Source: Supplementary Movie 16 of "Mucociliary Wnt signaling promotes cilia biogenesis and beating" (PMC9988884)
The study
The authors use the skin of Xenopus tropicalis (frog) embryos, which carries multiciliated cells with bundles of motile cilia, to test whether Wnt signaling acts in motile cilia and what it does there.

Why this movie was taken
It is one of three matching films of multiciliated cells on live stage 28 embryos: control buffer, WNT3A (a Wnt ligand), and WNT3A plus DKK1 (a Wnt antagonist). This is the WNT3A + DKK1 film, as labelled in the frame; both recombinant proteins were given at 2 µg/ml for 2 h. No morpholino injection is mentioned. Single panel, differential interference contrast (no fluorescent marker), 20x water objective, embryo held between coverslips. Recorded at 993 frames per second; one second (993 frames) is shown, slowed to 60 frames per second. Only about half the frames in the file are distinct. Pixel size 0.43 µm, so the field is about 150 by 43 µm; no scale bar or clock. Imaged regions typically held 2–4 multiciliated cells.

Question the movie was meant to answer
How do the cilia of multiciliated cells beat after treatment with WNT3A together with DKK1?

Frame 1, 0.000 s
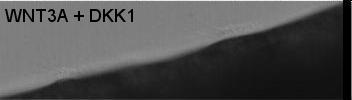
The skin of this frog embryo is seen edge-on, with yolk-rich, pigmented tissue blocking the light below and open medium above. Multiciliated cells sit scattered among mucus-secreting and other epidermal cells. From other work, each carries roughly 60–200 cilia (PMC12019409), anchored by basal bodies that are aligned so that the cilia beat in a shared direction. Axonemal dyneins slide the microtubule doublets using ATP, bending each cilium through a power and a recovery stroke, tens of times per second (modelling of this skin assumed 25; PMC12019409), and together the tufts sweep fluid along the body toward the tail.

The experiment probes whether Wnt signaling tunes this machinery. WNT3A engages Frizzled and the co-receptor LRP6; DKK1 binds LRP6 and blocks that pairing (PMC2882367). If WNT3A changes beating through LRP6, adding DKK1 should bring the beat back toward the control.

After 2 h in both proteins, at least two cells still bear cilia: faint, finely textured tufts stand over slight bulges of the surface, roughly 75 µm apart, with no tuft in sharp focus between them, as expected for spaced multiciliated cells. So the treatment has not stripped these cells of cilia. Individual shafts are hardly resolved in the overlapping tufts, and one instant cannot show whether they beat, how fast, or in which direction.

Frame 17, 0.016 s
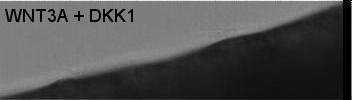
The cilia on both multiciliated cells are moving: within 16 ms the tufts change shape while the epithelial surface beneath them stays still, so the bending comes from the cilia and not from embryo drift. Over the upper cell, shafts first lean out past the cell's lower edge, then the tuft looks more compact and upright by about 8 ms, fans out again, and ends as a lower, fainter layer along the surface. The lower cell's tuft also stands up, spreads and then flattens. Close to the skin the lower cell's shafts shift mainly upslope, so one half of their stroke may be carried low over the surface.

The tufts are also probably pumping fluid. A small dark particle about 15 µm above the skin is carried downslope at roughly 0.5–0.6 mm/s, the first sign of the flow's direction, although one particle could also ride a current from elsewhere.

Axonemal dyneins are therefore probably still cycling after 2 h in WNT3A plus DKK1. Sixteen milliseconds is too short for a full beat at any rate expected here, so frequency cannot be read yet. Both tufts fade together at the end, perhaps because their cilia lie flat or leave focus, but video compression also erases such weak texture, so this does not establish synchrony.

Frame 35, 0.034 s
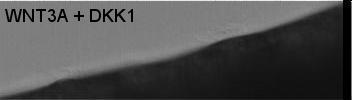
The cilia on both cells keep bending, and their motion begins to show two opposed halves. In the lower cell, texture close to the skin slides upslope at about 0.25 mm/s, while raised shafts at its downslope edge move the other way faster. Slow movement low over the surface and fast movement higher up is how recovery and power strokes usually differ, so the power stroke probably points downslope, the way the particle drifted.

The upper cell's shafts stand over its upslope half by 19 ms, remain raised through about 25 ms, then extend past the cell's lower edge by 31–34 ms, much as they did at the start. That likeness does not define a beat: many cilia overlap here, and different ones can reach the same lean at different times, so no frequency can be taken from it. The net direction over this cell is not yet clear.

Both tufts regained texture within 3 ms of the earlier shared fade, so that fade was probably largely compression rather than cilia lying flat. Dyneins probably still drive repeated bending with both proteins present, but whether DKK1 counteracts WNT3A requires the matching films.

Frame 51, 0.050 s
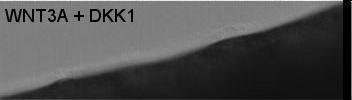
The cilia on both cells keep bending, and the opposed halves of the stroke stay in place. In the lower cell, raised shafts sweep downslope at several tenths of a millimetre per second while texture near the skin again creeps upslope at about a third of that speed. This strengthens the reading that the power stroke points downslope and the cilia return upslope, bent low over the surface.

In the upper cell, downslope-leaning shafts draw in over the cell by about 37–39 ms, some fan out past its lower edge again at 45 ms, and texture gathers over its upslope half by 50 ms. Leans only 11 ms apart are too close to be successive beats of one cilium, so they probably belong to neighbouring cilia at different phases, as metachronal coordination would produce. A full beat has not yet been separated from this overlap.

The lower tuft rises near 39 ms, lies lower and fainter around 45 ms, and stands up again by 50 ms. Both cells therefore remain motile in WNT3A plus DKK1.

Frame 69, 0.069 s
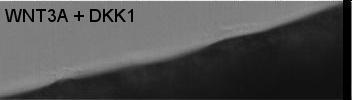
The cilia on both cells are still bending, and now the upper cell shows both halves of its stroke clearly. Shafts raised at its downslope edge sweep downslope at about 0.5 mm/s, while texture low over the cell travels upslope: it gathers over the lower half at 59–62 ms and by 69 ms lies upslope in thin strands nearly parallel to the surface. Those strands are probably bent distal shafts on the slow recovery stroke, and the fast, raised sweep downslope is probably the power stroke.

Some shafts reach past the cell's lower edge at 53 ms while others stay raised over its upper half, so neighbouring cilia are probably at different phases, which favours a metachronal spread over one shared posture.

The lower tuft stays compact until about 59 ms, then spreads and lies upslope by 69 ms, and it moves the same two ways at the same heights. Shared power-stroke direction in both cells fits basal bodies aligned by planar polarity, which 2 h in both proteins has evidently not upset. A complete, unambiguous repeat of the upper tuft's cycle has still not been seen.

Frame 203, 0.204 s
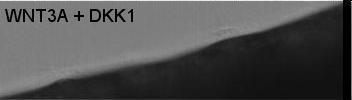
Both multiciliated cells are still beating after roughly two more cycles, and their state looks unchanged: tufts keep rising, leaning and lowering over an epithelial surface that holds still. The dyneins are therefore probably still being supplied with ATP, with no visible stall over this fifth of a second.

In the upper cell, shafts reach past the downslope edge near 152 ms, the tuft becomes lower and fainter through 161–169 ms, and shafts lean downslope again near 186 ms before curving strands gather over the cell by 204 ms. The curved, gathered posture at 143 ms returns only at 204 ms, 61 ms later, so a beat probably takes 60–80 ms, about 13–16 per second. The 34 ms between leans would then be different cilia in one tuft.

The lower cell also leans downslope near 186 ms. In both cells shafts keep sweeping downslope fast and raised, at roughly 0.8 mm/s, and returning upslope low and slow, at 0.25–0.3 mm/s. A fainter patch between them shows the same slow upslope return, so a third multiciliated cell probably lies there out of focus. Whether DKK1 opposes WNT3A still cannot be judged from this film alone.

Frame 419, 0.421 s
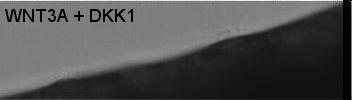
Both multiciliated cells keep beating with no visible decline, so the dyneins have probably been bending these axonemes continuously for over 0.4 s. The tufts remain as active as at 0.204 s and the epithelium stays still.

The upper cell's cilia gather over its upslope half at 361–370 ms, spread past the downslope edge by 387 ms, stand there as separate shafts at 404 ms, and draw back low over the cell by 421 ms. That order is the end of one recovery, a power stroke downslope, and the start of the next recovery. Broad waves of low shafts cross the cell upslope at about 0.25 mm/s and return roughly every 70–80 ms, and the likeness between 353 and 421 ms fits the same cycle, so this cell beats about 13–14 times per second. Finer streaks inside each wave are probably single cilia or small groups at slightly different phases.

The lower cell's tuft is compact and arched at 379 ms while its neighbour's is spreading, so the two probably beat out of phase. The out-of-focus patch between them beats too. A rate this low could reflect the treatment, temperature or confinement, so the matching films must decide.

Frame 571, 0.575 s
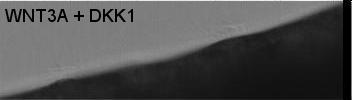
Both multiciliated cells are still beating after about two more cycles, with tufts as active as at 0.421 s and no stall over a still epithelium, so the dyneins probably remain powered and the beat is sustained.

The upper cell's cilia rise in a loose arch near 514 ms, spread over the cell by 523 ms and stretch upslope as strands nearly parallel to the surface at 532 ms, a recovery stroke crossing the cell. Separate shafts lean downslope at 548 ms, after which the tuft gathers again at 557 ms and forms strands by 575 ms. The strands at 532 and 575 ms are not the same phase: the first lie well upslope, late in recovery, while the second still arch over the middle of the cell, much as at 514 ms. Matching arch with arch gives about 60 ms, which fits 13–16 beats per second and not a rate above 20.

The lower cell also shows long, surface-parallel strands at both 532 and 575 ms, but given its neighbour's different phases at those moments, this is no evidence that the two beat together. Neither observation tells whether DKK1 opposes WNT3A.

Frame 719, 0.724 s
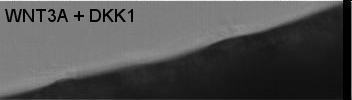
Both multiciliated cells are in the same state as at 0.575 s: they still beat, neither tuft has thinned, and the epithelium stays still. The dyneins have therefore probably kept bending these axonemes through about 0.7 s.

The upper cell's cilia arch over it at 655 ms and draw into surface-parallel strands by 672 ms as a recovery wave moves upslope. Separate shafts stand toward its downslope side at 681 ms, and the tuft lies lower and fainter at 690 ms. Strands appear again at 716 ms, but the main recovery waves stay close to 13 per second, so those strands are probably cilia at another phase rather than the next full beat. The lower cell's compact tuft recurs at 672, 698 and 716 ms, too often to mark its beat.

A large blurred body, out of focus, drifts downslope past both cells at about 0.5 mm/s, the direction of the raised sweep. This agrees with a power stroke that pushes fluid downslope.

At both 672 and 716 ms the lower tuft is compact while its neighbour's lies in strands, so the two cells are probably not phase-locked. DKK1's effect still needs the matching films.

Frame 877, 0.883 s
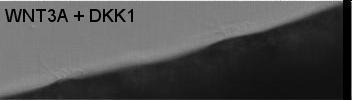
Both multiciliated cells keep the same state as at 0.724 s: they still beat with full tufts over a still epithelium, so the dyneins have probably stayed powered for nearly 0.9 s with no sign of fatigue.

The upper cell's cilia gather over its upslope half at 823 ms, some lean downslope as long separate shafts by 841 ms, and others draw into low strands at 849 ms and gather upslope again at 857 ms. Long shafts lean downslope once more by 875 ms. Leans 34 ms apart again exceed what one cilium could do at this cell's pace: the main recovery waves cross near 740 and 822 ms, about 80 ms apart, so the leaning shafts probably belong to groups in different phases.

Fluid is visibly being moved. From about 0.86 s a small particle some 25 µm above the lower cell is carried downslope at about 0.6 mm/s, the way the raised shafts sweep, which supports downslope as the power-stroke direction.

The lower cell ends in a fan with a long downslope-leaning shaft, but its timing is less clear. Beating and flow alone do not show that DKK1 blocked WNT3A.

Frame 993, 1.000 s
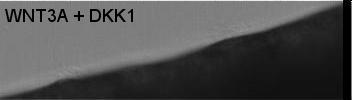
Both multiciliated cells finish the recorded second still beating, with tufts as active as at the start over a still epithelium, so the dyneins have probably stayed powered throughout in WNT3A plus DKK1.

The upper cell gives one of its clearest strokes here. Shafts lean downslope at 937–941 ms, at the end of a power stroke, arch on the cell's downslope side by about 950 ms, carry that arch upslope through 959–967 ms, and lie low over the upslope half by 973 ms. A long shaft leans downslope again at 989 ms and the tuft fans out. The recovery waves centre near 896 and 965 ms, so this cell still beats about 13–14 times per second, as it has throughout. The lower cell's long downslope shaft recurs after 75 ms, at 883 and 958 ms, close to one of its beats, and its overall pace is slightly faster, about 15–16 per second.

The particle seen above the lower cell continues downslope and leaves by about 0.91 s. The cilia are thus clearly motile and pump fluid in one direction, but whether DKK1 cancels a WNT3A effect through LRP6 depends on many cells measured across the three films.

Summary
In frog embryonic skin, multiciliated cells carry tufts of cilia that axonemal dyneins bend using ATP; from other work, basal-body alignment makes them sweep fluid in one direction. WNT3A acts through Frizzled and LRP6, and DKK1 blocks LRP6 (PMC2882367). After 2 h in both proteins, two cells about 75 µm apart bear full tufts that beat from 0.000 to 1.000 s while the epithelium stays still, and a fainter patch between them is probably a third cell out of focus. The dyneins thus probably remain powered throughout.

The upper tuft repeats its postures about every 77 ms, or 13–14 beats per second, and the lower cell beats about 15–16 times per second. Shorter repeats of 31–44 ms were neighbouring cilia at different phases. In both cells raised shafts sweep downslope fast (about 0.5–1 mm/s) and return upslope low over the skin at about 0.25 mm/s, so the power stroke probably points downslope. Small particles drift the same way at about 0.6 mm/s, near the start and at 0.86–0.91 s.

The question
The movie answers how these cilia beat: continuously, at about 13–16 per second, with a shared power-stroke direction, net downslope flow and no decline over the second. WNT3A plus DKK1 neither removes nor paralyses them. By the same measure, cells in the control film beat at about 19 per second and those in the WNT3A film at 17–18. So in these examples WNT3A did not raise the frequency, and the cells with DKK1 are the slowest; a simple return of frequency to control is not seen. The study's movie legends report that WNT3A speeds embryo gliding and DKK1 reverses this, so a Wnt effect may lie in the stroke's shape or force rather than its rate. With one embryo per film, temperature, confinement or embryo differences could explain these gaps. Many embryos are needed to judge DKK1's effect.

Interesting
First, particle drift differs between the films: about 0.2–0.5 mm/s in control, 0.85–1.05 in WNT3A and about 0.6 here. That order would fit DKK1 partly opposing a WNT3A gain in pumping without a gain in frequency. Confidence is low, since only a few particles at different heights and places were seen. Dense tracer beads at fixed heights, in many embryos per treatment, would test it.

Second, several fine streaks travel upslope within each beat of the upper tuft. They are probably single cilia or small groups recovering slightly out of phase, although a metachronal wave running upslope could add to the pattern. Confidence is moderate. Sparsely labelled axonemes would separate shaft movement from wave movement.

Third, the two cells beat at slightly different rates and drift in phase, so they probably keep independent rhythms despite a shared stroke direction. Polarity would then be set by the tissue while timing is set by each cell, with weak or no fluid coupling at this spacing. Confidence is moderate. Longer recordings of cell pairs at varied distances, with fluid viscosity altered, would test it.

